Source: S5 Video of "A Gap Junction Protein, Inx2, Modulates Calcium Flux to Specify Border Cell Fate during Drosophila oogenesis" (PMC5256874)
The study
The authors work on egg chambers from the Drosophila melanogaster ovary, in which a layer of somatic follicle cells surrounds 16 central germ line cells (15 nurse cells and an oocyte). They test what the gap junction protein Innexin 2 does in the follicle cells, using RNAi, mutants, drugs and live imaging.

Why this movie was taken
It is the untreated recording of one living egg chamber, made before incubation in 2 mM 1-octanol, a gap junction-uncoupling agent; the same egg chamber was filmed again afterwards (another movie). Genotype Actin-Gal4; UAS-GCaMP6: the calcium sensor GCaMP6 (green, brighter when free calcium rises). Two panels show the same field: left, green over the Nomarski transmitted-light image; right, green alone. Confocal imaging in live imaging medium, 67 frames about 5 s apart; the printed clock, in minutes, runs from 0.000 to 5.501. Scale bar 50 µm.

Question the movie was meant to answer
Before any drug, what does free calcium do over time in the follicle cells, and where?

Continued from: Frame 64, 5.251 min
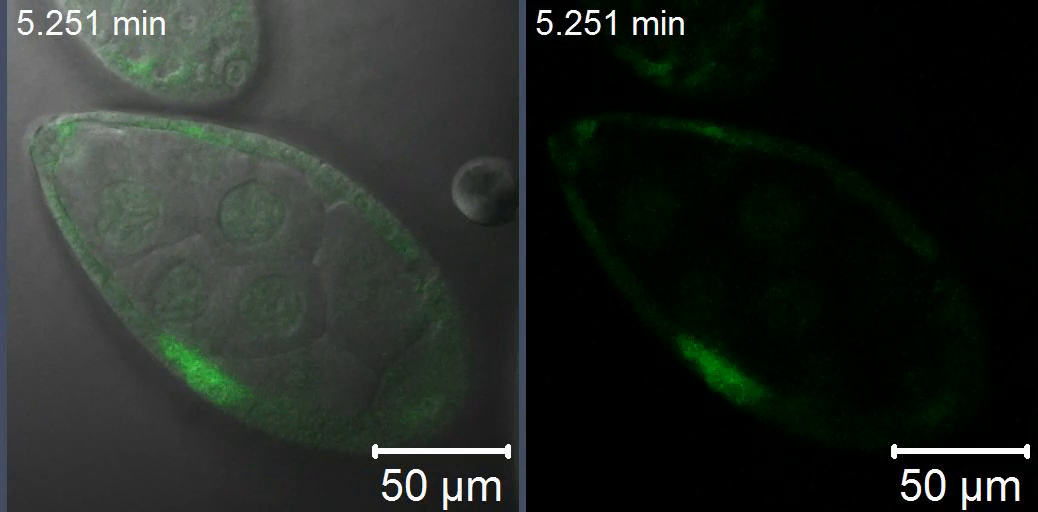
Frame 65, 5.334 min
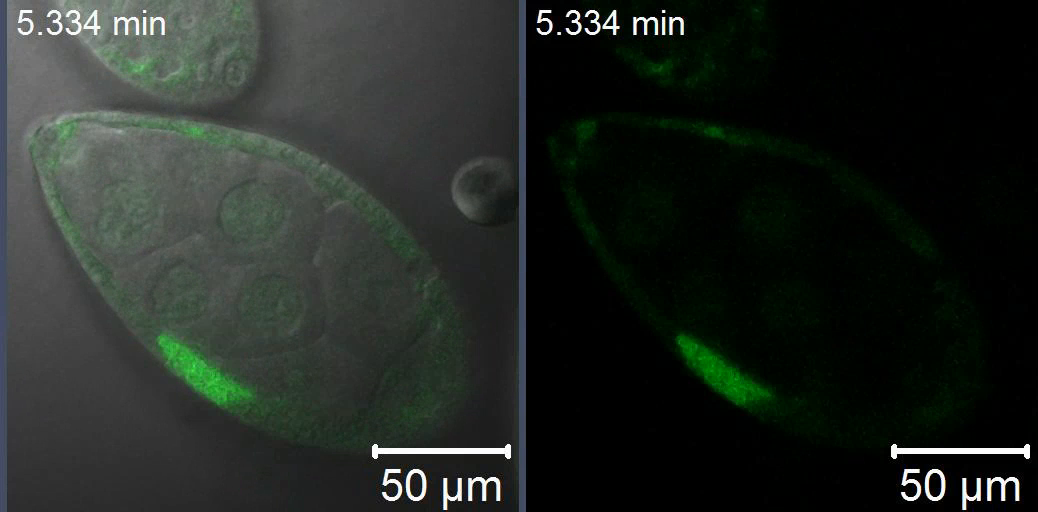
The follicle cells in the reactivated flank group are raising calcium further while still recruiting neighbours on the posterior side. The posterior end advanced about 4-5 µm in 5 s, close to 1 µm/s, and the anterior end only about a micrometre, so the active region is now roughly 40-45 µm long. GCaMP6 also brightens within it: the anterior part, thin and patchy at 5.251 min, is now bright through nearly the full thickness of the epithelium, and the inner border against the germ line is smooth. The later-recruited cells have therefore probably opened their own ER channels instead of merely receiving diluted calcium, and release still outpaces the pumps.

The anterior edge is sharp, as in the posterior group, and probably follows a cell border. The next cells there may receive too little IP3 through gap junctions, or be refractory or poorly coupled. The wave has thus become one-sided, although 5 s is too short to call the anterior stop permanent.

Elsewhere calcium changed little, including in the flattened cell and the neighbouring chamber.

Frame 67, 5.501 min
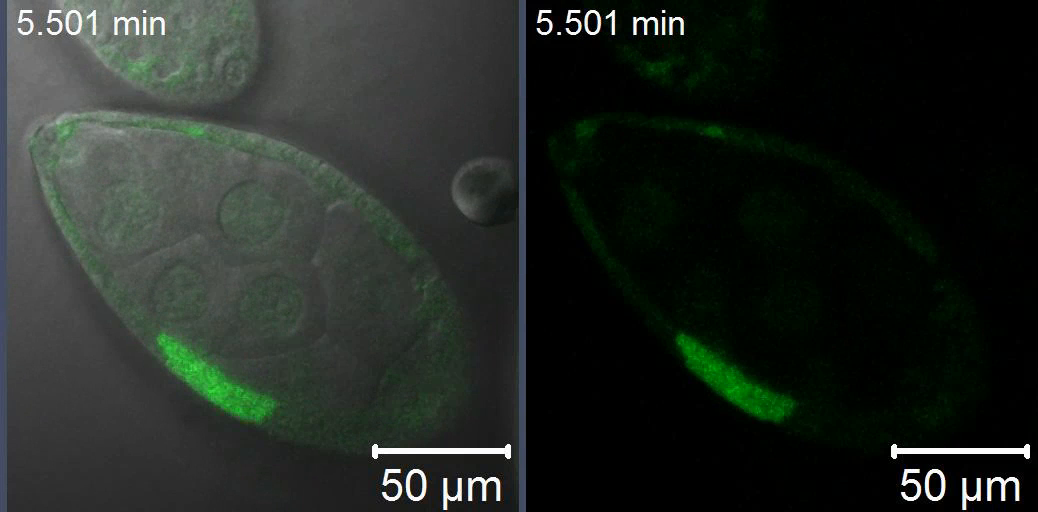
The follicle cells in the reactivated flank group have kept recruiting neighbours on the posterior side. By 5.417 min the active region had gained another 5-7 µm there, probably about one cell, initially dim at the tip. Five seconds later the edge had moved only a micrometre or two more, but the new cells were nearly as bright as the core and ended at a blunt, sharp border. A faint rise followed by filling-in fits IP3 or calcium crossing gap junctions and then triggering ER release. Since 5.167 min this front has covered about 18 µm, near 1 µm/s, similar to the slow wing disc waves that need the IP3 receptor and Innexin 2 (PMC4980486). The anterior edge did not move, so those cells may be refractory after their recent response, or poorly coupled.

The recording ends with calcium still high, so recovery is unseen. Before any drug, follicle cells thus fire locally, sometimes repeatedly, in single cells or groups up to about 50 µm, without a chamber-wide wave in this plane. Spread looks coupled, but only blocking the junctions can test that.

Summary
Follicle cells keep cytosolic calcium low with pumps, and channel opening, probably ER release through IP3 receptors, raises it within seconds. GCaMP6 showed such rises locally and at separate times. A flank group was already high at 0.000 min and mostly recovered within about 15-20 s. Anterior cells fired just after 0.250 min and then stayed about 1.5-2 times above their earlier level to the end. Posterior cells beside the oocyte fired at 1.583 min and the active region grew to about 40 µm by 1.750 min. The first posterior cells recovered within about 20-30 s, while later-recruited ones held high calcium until about 2.8 min; only a weak focus was left by about 4.2 min. One probable single cell fired at 3.5 min. The first flank site fired again at 4.500 min, briefly drew in its neighbours, mostly recovered, and refired at 5.167 min, reaching about 50 µm by the end. The ordered spread, at 1-2 µm/s, fits IP3 or calcium crossing gap junctions. In a neighbouring chamber, one patch rose from 1.333 min and a second area was recruited beside it from 2.917 min, at a similar speed.

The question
The movie answers the descriptive question clearly for this plane of one chamber. Before drug, follicle cells produce spontaneous calcium rises at the anterior end, along the flanks and at the posterior end, in single cells or groups up to about 50 µm. Most of the epithelium stays low, and no wave crosses the chamber. The patch at 0.000 min, the posterior group at 1.583 and 2.750 min, and the flank group at 4.750 and 5.501 min show this best. The mechanism is only partly answered: neighbour-to-neighbour spread suggests coupling, but independent firing or a shared trigger is not excluded. Gap junction dependence needs the octanol recording and a vehicle control. Germ line calcium cannot be judged, which matters because nurse cell and follicle cell rises can coincide (PMC8330916).

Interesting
1. One flank site was active at 0.000, 4.500 and 5.167 min, with nearly the same anterior limit each time, although neighbours beyond it responded weakly at 4.584 min. It may contain excitable initiator cells beside a poorly coupled or less responsive border. Recurrence is fairly certain; cell identity is not. Longer 3D imaging with membrane and Innexin 2 markers, plus photo-uncaging IP3 on each side, would test this.

2. Response length varied even inside one group: the first posterior cells recovered in 20-30 s, like the first two flank transients, but their later-recruited neighbours stayed high for up to about 85 s. The neighbouring chamber also held calcium for over a minute. Long responders may sustain release, admit external calcium, or lack nurse cell contact; losing the germ line innexin Zpg lengthens follicle cell rises from about 8 to 47 s (PMC8330916). Repeats with calcium-free medium, IP3 receptor or Orai knockdown, and germ line *zpg* RNAi would separate these.

3. The rounded cell lost half its signal in about 45 s, stayed level until about 3 min, and nearly matched its neighbours by the end. The flattened cell halved within about 2 min and then held steady, still well above its neighbours. Both may have been recovering from stress, perhaps from dissection, and the flattened cell may also carry more sensor. Bleaching is unlikely, since quiet cells did not dim; focus could contribute. A co-expressed calcium-insensitive fluorophore and a cell-death dye would test it.

